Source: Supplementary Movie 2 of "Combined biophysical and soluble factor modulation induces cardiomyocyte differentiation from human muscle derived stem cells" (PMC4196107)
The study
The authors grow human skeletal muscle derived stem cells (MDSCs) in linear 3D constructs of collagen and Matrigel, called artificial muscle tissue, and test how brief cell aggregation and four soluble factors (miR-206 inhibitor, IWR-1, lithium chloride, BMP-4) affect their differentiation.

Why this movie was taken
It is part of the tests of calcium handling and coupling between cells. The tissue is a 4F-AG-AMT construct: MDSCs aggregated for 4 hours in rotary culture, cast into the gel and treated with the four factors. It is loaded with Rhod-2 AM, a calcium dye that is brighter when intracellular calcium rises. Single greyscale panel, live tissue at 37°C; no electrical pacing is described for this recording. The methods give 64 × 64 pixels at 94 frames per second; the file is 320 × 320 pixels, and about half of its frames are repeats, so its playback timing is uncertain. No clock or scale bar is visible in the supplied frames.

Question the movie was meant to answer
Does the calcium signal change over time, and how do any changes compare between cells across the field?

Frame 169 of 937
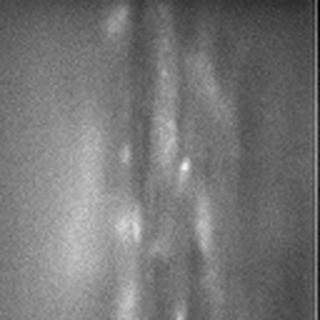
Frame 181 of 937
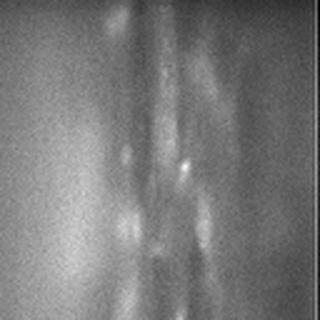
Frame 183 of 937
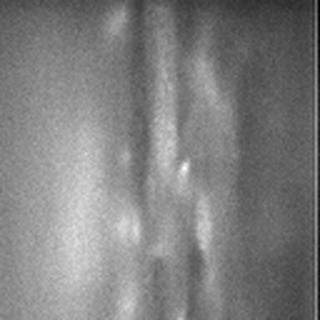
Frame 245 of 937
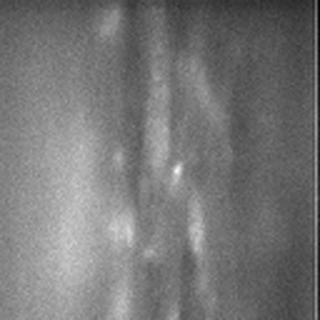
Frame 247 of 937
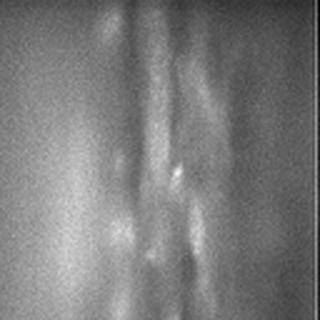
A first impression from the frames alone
Early beats are followed by pauses that nearly preserve the underlying schedule. Notes' timing: beats 2, 5, 8 and 13 come 44-52 frames after the previous beat, and the next comes after 75-78. Each pair spans about 121-126 frames, close to two ordinary cycles. Established: in heart, a full compensatory pause suggests a premature beat that did not reset the main pacemaker. Inference: this tissue may contain two interacting trigger sites, or one site with refractory interactions. Four examples in a short record are suggestive only.

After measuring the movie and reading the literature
Early beats followed by pauses in lab-grown muscle
In one calcium movie of lab-grown human muscle, all four early beats that can be followed up were followed by a longer gap that nearly restored the beat schedule, but what causes the early beats, and where they start, was not tested.

What cannot be settled comes first: no test stimulus, voltage record or wide field exists, so why the early beats occur and where they start is untested. The evidence is four early beats in one recording of one construct.

The first reader's timings are right. Fifteen calcium upstrokes can be timed, and the diffuse glow beside the fibre, which moves little, gives the same times as the whole field. Beats 2, 5, 8 and 13 come 44-52 file frames after the previous beat; in 4 of 4 the next gap is 75-78 frames, longer than all five ordinary cycles. The pairs reach 94-98% of two ordinary cycles. Shuffling the intervals, with allowance for how early beats were chosen, rarely does this (p 0.0002 to 0.003). A fifth early beat, number 15, has no follow-up.

The first nine intervals are three rounds of short-long-medium, a trigeminy-like run (corrected p 0.019). Three of the four early beats belong to it, so they are not independent trials.

Timing is not the cause. At 94 file frames per second the movie's upstrokes fall at 618 and 1119 ms, where Fig. 6a draws its lines. Calcium also falls lower before late beats than before early ones. Fig. 6a already shows the first early beat and most of its pause but stops just before the next beat.

The interpretation holds only in part. A plain reset predicts pauses that are too short in all four cases. An undisturbed clock predicts pauses that are too long in all four. A nearly constant pause fits best, which a reset followed by one slow cycle would give just as well. A single pacemaker whose next cycle lengthens after a short one needs no second site, and a coupled extrasystole fits the near-constant coupling.

One lead favours a second source. Along-fibre motion follows the calcium beats (87% explained); sideways motion mostly does not (22%) and has its own rhythm near 50 frames. But early beats are not locked to it, and every tracked patch moves together, as it would if the stage moved. Early and ordinary beats cross the field in the same order, though the field is only about 250 um wide.

The only other movie beats regularly (CV 0.05 against 0.20) but is not a matched control. The nearest paper, from the same group, noted that such tissue beats less steadily than iPS tissue. What remains new is the early-beat and pause pattern itself: a small, real example of a known kind.

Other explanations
1. One pacemaker with negative cycle-length restitution (short cycle lengthens the next), no second site. For: modelled in a sinoatrial cell (PMC3923067); overall slope -0.60; near-constant pause. Against: needs its own cause for the early beat; similar intervals have different successors (33.6 to 25.8, 34.8 to 33.6). About 0.35.
2. Coupled extrasystole (triggered or re-entrant). For: coupling 22.0-23.6 in three repeats, then 25.8. Untested: no voltage record. About 0.3, overlaps the best reading.
3. Independent second site (parasystole). For: sideways tissue motion has its own rhythm near 50 file frames; in-field beats explain 22% of it, against 87% of along-fibre motion and 96% of calcium. Against: early beats are not locked to it (circular-shift p 0.33), near-fixed coupling is not classical parasystole, and all eight tracked patches move together (r 0.97-1.00), as stage or bath motion would. The weak locking of all beats to it (p 0.03) may come from beat motion leaking into the sideways trace. About 0.15.
4. Different start point for early beats inside the field: not found; onset order is the same within about 0.2 kept frame. The field is only about 250 um wide, so sites outside it are untested.
5. Playback or dropped frames: about 0.03 (Fig. 6a match; calcium baseline follows interval).
6. Chance grouping: about 0.08; selection-corrected p 0.0002-0.019, but one recording.
7. Motion artefact: about 0.02; the diffuse glow gives the same times.

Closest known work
Nearest: PMC3984572 (opened, passages). Same group, MDSC tissue, Rhod-2. States that iPS tissue kept steadier, rhythmic contractions than MDSC tissue and that some MDSC cells were unsynchronised. Left as new: the 4 of 4 early-beat/long-pause pairs and the short-long-medium run, in one recording.
PMC12900431 (opened, passages): phase resetting in human iPSC cardiomyocyte spheroids; modulated parasystole with bigeminy and trigeminy in patients. Same framework; differs by delivered stimuli and true cardiomyocytes.
PMC3923067 (opened, passages): cycle-length restitution in a model sinoatrial cell; rival without a second site.
PMC9541716 (opened, passages): murine cardiomyocyte cultures whose excitation origin changes often and irregularly. Same: site changes underlie irregular beating; differs: electrode mapping, and no compensatory-pause analysis in the passages returned.
PMC8178324, PMC4452796, PMC13002374 (opened, passages): interval variability, ectopic activity or pauses over 3 s, beat irregularity; no compensatory pause in the passages returned.

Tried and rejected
Full compensatory pause as the exact rule: overshoots in 4 of 4; constant pause fits better. Slope of -1 among early pairs: not found, -0.37. Different onset order for early beats: none. Sideways motion as trigger of early beats: no locking; fast shifts precede early and ordinary beats alike. Playback artefact: rejected. First registration script failed; the replacement recovered a synthetic 5.3, -3.2 px shift as 5.2, -3.2.

